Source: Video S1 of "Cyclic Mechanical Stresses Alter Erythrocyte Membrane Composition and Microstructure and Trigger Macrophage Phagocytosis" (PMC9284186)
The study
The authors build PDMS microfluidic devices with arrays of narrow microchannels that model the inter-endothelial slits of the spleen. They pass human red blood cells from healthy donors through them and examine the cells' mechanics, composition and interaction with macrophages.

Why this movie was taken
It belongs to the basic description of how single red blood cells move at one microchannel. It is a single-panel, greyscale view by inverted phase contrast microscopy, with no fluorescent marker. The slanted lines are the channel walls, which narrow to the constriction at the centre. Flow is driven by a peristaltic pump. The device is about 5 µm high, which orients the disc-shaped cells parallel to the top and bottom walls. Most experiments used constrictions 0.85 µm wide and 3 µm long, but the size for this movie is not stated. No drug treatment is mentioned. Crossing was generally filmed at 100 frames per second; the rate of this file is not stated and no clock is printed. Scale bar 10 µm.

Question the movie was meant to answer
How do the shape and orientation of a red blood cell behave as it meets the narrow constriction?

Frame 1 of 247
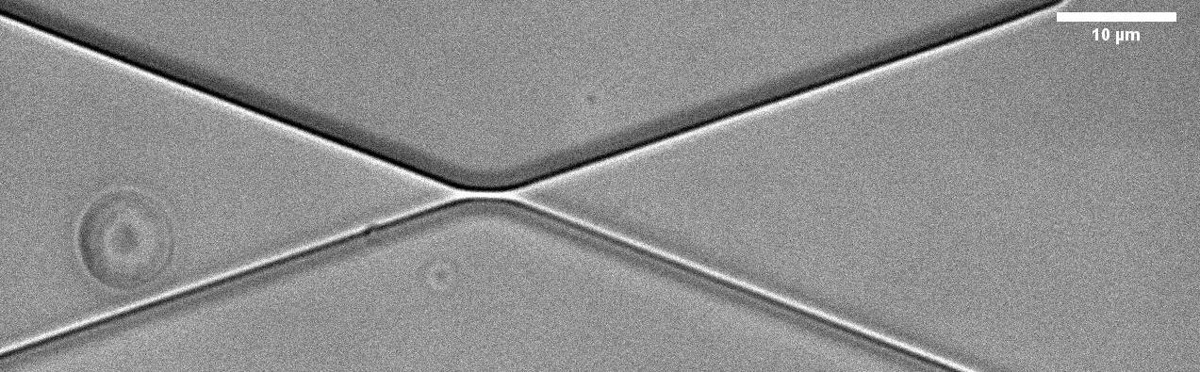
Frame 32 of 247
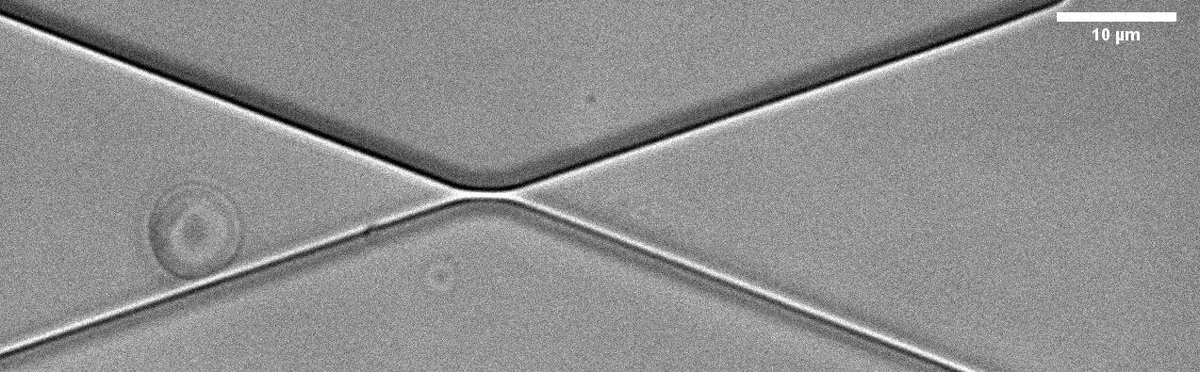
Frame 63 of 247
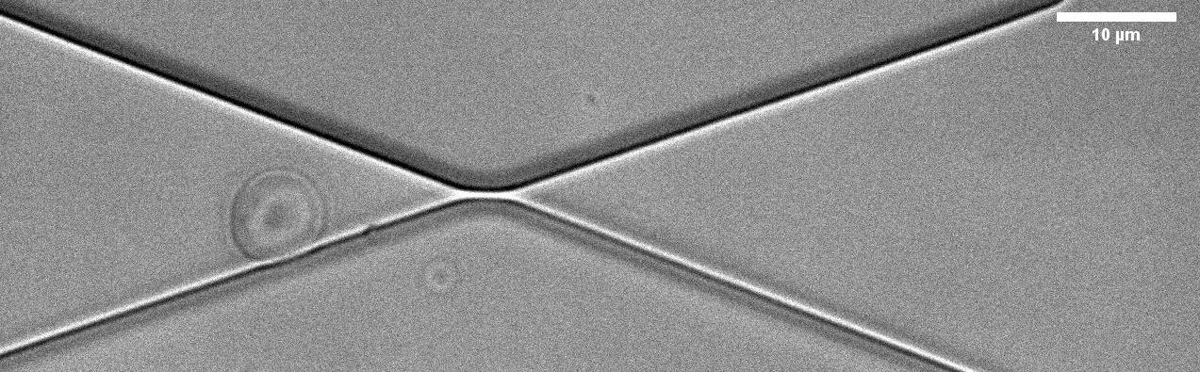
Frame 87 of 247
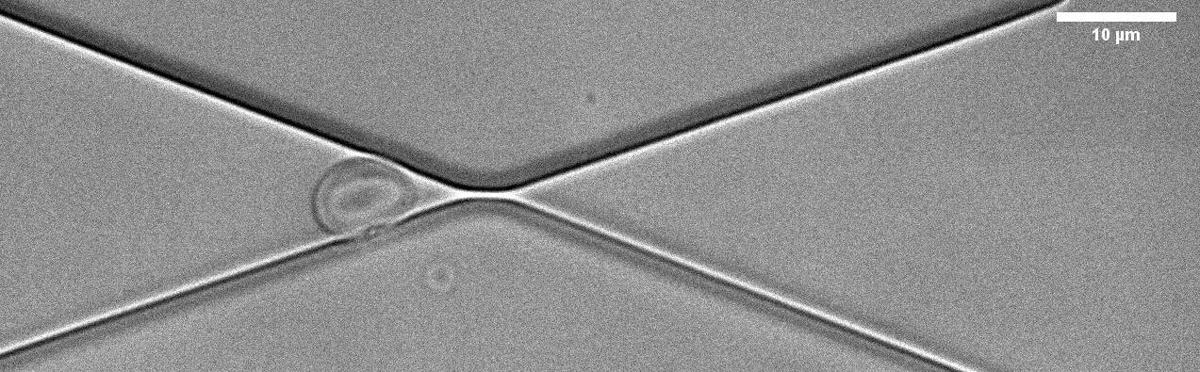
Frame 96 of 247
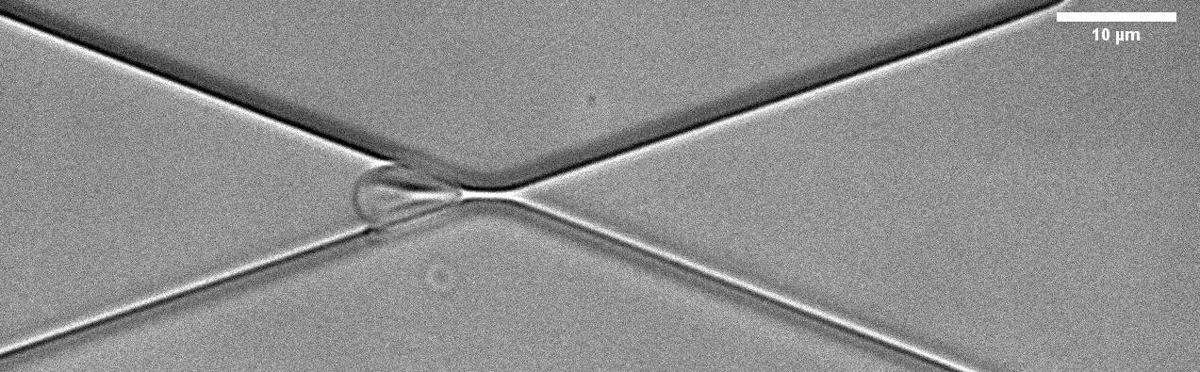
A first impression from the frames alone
The cell comes out with a different optical signature: faint and ringed before, dense and sharp after. Seen: before the slit (frames 1-78) the cell is pale, with diffuse concentric rings, a dark centre and a faint outer ring. After it (about 182-247) the cell has a strong dark rim, a crisp bright halo and a bright-bordered, grey-cored dimple. The channel walls look the same throughout, so a change of microscope focus is unlikely. The difference lasts to the end, after the outline has rounded. Inference: the cell may have moved to another height in the 5 µm chamber, or it may now be thicker, more cup-like or more concentrated in haemoglobin (water or membrane loss). The notes treat size and dimple shape but not this lasting contrast change. It also weakens the 8.0 to 7.6 µm size comparison, because defocus can widen an apparent outline.

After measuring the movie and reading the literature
Sharper red cell after slit: probably height
In the one folding red blood cell filmed, the pale cell comes out of a narrow slit sharply outlined, most likely because it left at a different height relative to the microscope's focus, although its height was never measured and nothing shows its contents changed.

The deciding tests are missing: a through-focus stack of a still cell, quantitative phase imaging and a wide-channel control. What follows is therefore one seen change and a probable cause.

Seen, in 1 of 1 folding cells: the cell is pale and ringed before the slit and dark-rimmed with a bright halo afterwards. Contrast rises from 11-13 to 30-33 grey levels, edges steepen about 3.5 times, and the change lasts to the end. The walls are identical, so the focus and lamp did not change. In 0 of 1 twisting cells does contrast rise (21-22 before, about 20 after), though focus and crossing mode differ.

Probable cause: a different height relative to focus. Transparent objects nearly vanish in focus and reverse contrast on either side, and a simulated cell becomes crisp within 1-2 µm. An unchanged cell moved up to 2.5 µm fits better (1.35) than a cell at one height with plausible changes of shape and density (0.98). But a cell at one height with everything free ties at 1.35, if refractive contrast rises sixfold. I reject that as implausible; the fit does not reject it.

Several results weaken the height reading. The pre-slit fit is moderate and the cell's height there is not identified. The best shift uses all the free room in the chamber. The model also prefers a shift in the twisting movie, where contrast barely changed. Total darkness overlaps before and after but is higher just after the slit, and it drifts in the other movie too, so it cannot settle haemoglobin content. I put height at about 60%.

The main rival is a lasting cup or tilt, about 25%. The dimple looks off centre after the slit, but measured asymmetry is no greater than before (0.42-0.49 against 0.46-0.64), so I withdraw my earlier claim that it increased. Tilt was not modelled. One-sided cups are known after obstacle arrays. A denser cell as the main cause is unlikely; a few per cent change cannot be judged. In the source paper volume loss needs tens of crossings.

The first reader saw the change correctly, was right to suspect height, and right to distrust the size comparison: the dark rim has nearly the same radius before and at the end. The source paper uses the movie for folding, and its Figure 1d stops before the sharp late phase. Left as new is only an unmeasured possibility in one cell.

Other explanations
1) Lasting cup shape or out-of-plane tilt at the same height: about 25%. For: the dimple looks off centre and angular after the slit, and one-sided cups after obstacles are known. Against: in-plane lopsidedness and dimple offset are no greater than before; shape-only fits at one height are worse (0.90 against 1.34). Tilt was not modelled and an axisymmetric projection tests cups weakly. 2) Denser cell (water or membrane loss) as the main cause: about 5%. Against: at one height refractive contrast must rise three- to sixfold, edges of the tested ranges; population volume loss needs tens of crossings. For: integrated darkness is higher just after the slit. A few per cent change is not excluded. 3) Position in the field or uneven light: about 5%; walls look alike on both sides and S2 shows no rise. 4) Refocus, lamp, display, splice or a different cell: about 1%; walls and mean grey do not change and the cell is followed through the slit. Remainder: mixtures with no dominant cause.

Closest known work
Nearest: PMC3928359 (opened): transparent objects nearly vanish at exact bright-field focus and reverse contrast with defocus. Same optical effect, not a red cell in a slit. PMC6885519 (opened): refocused quantitative phase imaging of red cells in constrictions; optical volume rises inside. It measures what this movie cannot. PMC8303182 (opened): cells leave obstacle arrays as uneven-rimmed discs or one-sided cups and recover in seconds to 10-20 s; supports the cup rival. PMC11745357 (opened): slits 0.80 x 2.77 x 4.70 µm; authors argue against significant PIEZO1-Gardos volume loss. PMC7303906 (opened): in-plane shape recovery after a constriction. PMC9963977 (opened): nothing relevant in the passages read. PMC10622898: not available. Left as new: only the unmeasured possibility that folding moves cells across the chamber height.

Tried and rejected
Refocus, drift, lamp and splice or copied movie: excluded. Cell speed as a gauge of height: 2.3 against 2.2 px/frame far out, 3.2 against 3.6 near; inconclusive. Phase-contrast simulation: unrealistic, discarded. Outline area: unstable on the pale cell, not used. Withdrawn from my first report: that the dark rim and dimple become lopsided after the slit. The rim's azimuthal SD rose only in step with contrast, and normalised asymmetry does not rise. Withdrawn: integrated darkness as evidence against density change. Weakened: fits as evidence for height, since an all-free fit at one height ties and the S2 control is not specific.

